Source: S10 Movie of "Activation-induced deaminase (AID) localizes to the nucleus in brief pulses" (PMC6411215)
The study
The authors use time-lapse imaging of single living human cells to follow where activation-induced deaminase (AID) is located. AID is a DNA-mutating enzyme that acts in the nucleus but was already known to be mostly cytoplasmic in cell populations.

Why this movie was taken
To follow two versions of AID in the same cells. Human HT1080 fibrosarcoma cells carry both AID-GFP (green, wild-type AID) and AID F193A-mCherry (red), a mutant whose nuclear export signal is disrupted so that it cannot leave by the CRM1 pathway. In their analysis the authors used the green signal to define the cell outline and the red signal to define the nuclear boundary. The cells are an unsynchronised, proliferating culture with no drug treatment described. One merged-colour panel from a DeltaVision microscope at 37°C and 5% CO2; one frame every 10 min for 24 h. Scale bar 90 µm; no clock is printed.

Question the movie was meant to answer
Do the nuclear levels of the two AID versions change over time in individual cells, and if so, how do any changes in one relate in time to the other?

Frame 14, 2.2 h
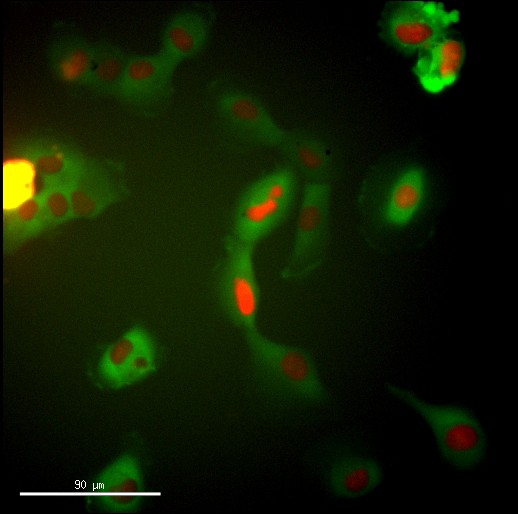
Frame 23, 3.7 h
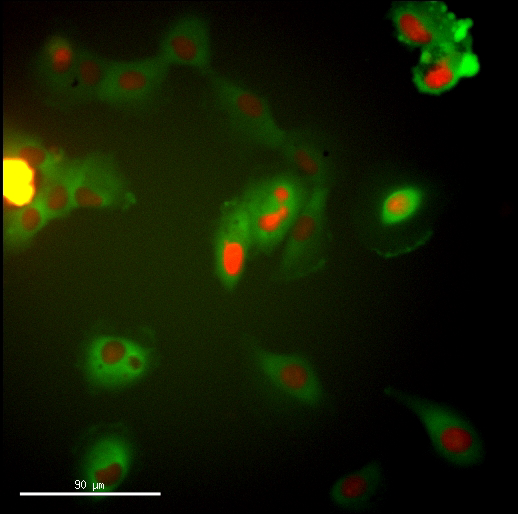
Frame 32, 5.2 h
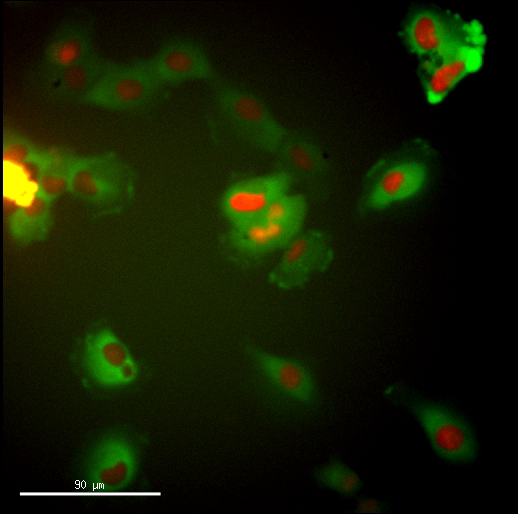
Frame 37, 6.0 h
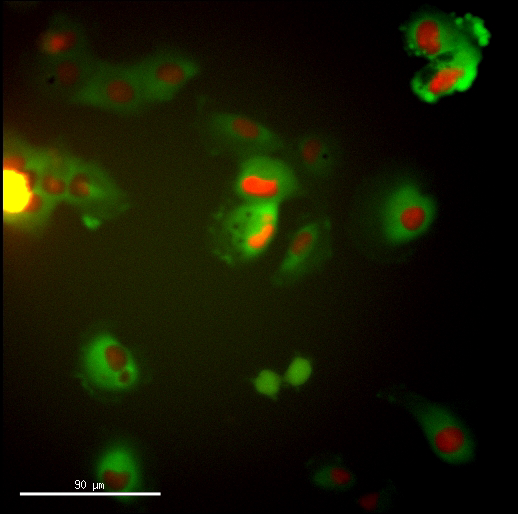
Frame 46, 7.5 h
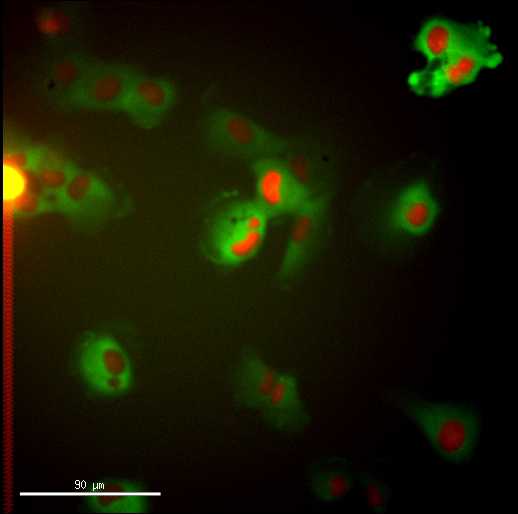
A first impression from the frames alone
Wild-type AID enters the interphase nucleus while the export-blocked mutant leaves it, and both reverse. Seen: in two separate cells AID-GFP rises in the nucleus to about the cytoplasmic level. Over the same frames nuclear F193A falls by roughly a quarter to a third and cytoplasmic mutant rises. Neither cell divides and both re-sort within about an hour. Neighbours stay sharply sorted, and AID-poor vacuoles in the lobed cell stay dark. Known: F193A cannot use CRM1, so its sudden exit needs another route. Inference: both proteins move down their gradients at once, as expected from a brief envelope opening or a passing loss of pore selectivity. A regulated CRM1-independent exit coupled to wild-type entry is the more novel alternative. An import burst of wild type alone does not explain the loss of mutant.

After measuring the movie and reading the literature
Some AID nuclear pulses are general nuclear leaks
The paper already shows that a mutating enzyme briefly enters the nucleus while its trapped version leaves; in two of its other movies an unrelated nuclear protein leaks out in 6 of 11 such entries, and also in four cells with no detectable enzyme, so at least some of these pulses look like a brief loss of the nuclear barrier.

What decides cause in the two S10 cells, a third nuclear protein or a rupture marker, was never imaged. What follows about mechanism is inferred from other movies.

The exchange itself is real in 2 of 2 named cells. In the chain cell one 10 min step takes nuclear F193A down 34% and doubles nuclear AID-GFP at constant nuclear area, while two neighbours change red by -9% and -2% and keep their green sorting. It reverses in about 40 min. In the lobed cell the mutant falls 23% and green doubles, but reversal takes about 90 min and red recovers before green, unlike the report's hour.

It is not new. Fig 5 shows and plots these same cells, S7 Fig plots the cytoplasmic rise, and the text gives 94% synchrony with the mechanism left open. S6 Fig only shows expression.

The first reader asked for an inert nuclear reporter. S2 and S3 carry mKO2-CDT1, used there as a nuclear marker. Of 11 AID entries I checked in four cells, CDT1 fell 20% or more in 6, all in two cells (A and D). In three it fell 9-11%, about control scatter, and in cell E it did not fall in either of two entries. An automatic survey found only 9 of 61 calls beyond the control tail; it is contaminated by neighbours, but it does not support a general rule. My sample was partly chosen through CDT1 drops, so 6 of 11 may be too high.

The strongest positive evidence does not involve AID: four S2 cells without detectable AID-GFP lose and regain nuclear CDT1 in six events. In the one event where I balanced the signal, about three quarters of the lost CDT1 reappeared around the nucleus. Two of these nuclei are lobed and one has a herniation-like tip. Leaks of this kind therefore occur in this HT1080 line without detectable AID.

Seen: coincident, reversible movement of unrelated proteins in some cells. Untested: that the cause is a tear rather than loss of pore selectivity, and that it applies to the S10 cells or to other published pulses. NLS-reporter spill is the standard rupture readout in the nearest other paper I opened (PMC11988277).

A decisive test is AID, an NLS reporter and a BAF or cGAS marker together at 30 s intervals; pulses with the NLS reporter fully retained would favour regulated entry.

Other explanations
Regulated AID entry coupled to CRM1-independent exit of F193A (about 12%): supported by cell E, 0 of 2 entries with CDT1 loss; opposed by 6 of 11 entries with CDT1 loss and by leaks in four AID-GFP-negative cells.
Passing loss of pore selectivity without a tear (about 12%): fits the exchange equally well; lobes and herniations only lean towards a tear. No marker here separates the two.
Nuclear proteolysis of F193A (about 1%): does not explain cytoplasmic red rising and fast recovery.
Defocus, rounding or overlying cytoplasm (about 5%): nuclear area is constant and neighbours are stable, but no z-stacks exist and mass balance fails to close in the chain cell. N/C up to 1.5 may partly be thickness.
Mitosis: no rounding or division seen in these frames.

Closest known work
PMC6411215 (opened; source): same events in the same cells, read as pulses. Left as new: only the use of its CDT1 movies as a leak test.
PMC11988277 (opened by keyword passages): nearest other paper opened; uses NLS-GFP spill as the readout of interphase rupture, wild-type MEFs 8% over 3 h, blebs rupturing in more than 95% of cases, HT1080 used for blebbing. Same: reversible spill of a nuclear protein. Differs: no AID or F193A.
Abstract only: PMC8657813 (transient interphase ruptures and ESCRT repair), PMC13761373 (blebs lead to multiple ruptures).
PMC4833568 not in the open collection.
No paper linking AID pulses to rupture appeared in nine title/abstract searches.

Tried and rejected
Broader claim that many or most published pulses are ruptures: dropped, because 5 of 11 checked entries lack a clear CDT1 drop and a check shows only 9 of 61.
First survey gave no output, rewritten. N/C-jump survey and stricter survey remain contaminated by overlapping neighbours; their negative counts are reported above.
The 11 entries are not a random sample: some came from cells the paper shows or from a search for CDT1 drops, so 6 of 11 may be too high. Cell B (S2) was already in a pulse at frame 1 (CDT1 21.9 at frame 2 rising to 29 as AID cleared); no onset, so not counted.
Upper-lobe tracking discarded. Frames where the tracker had not locked on were ignored. S11 and S12 not measured.

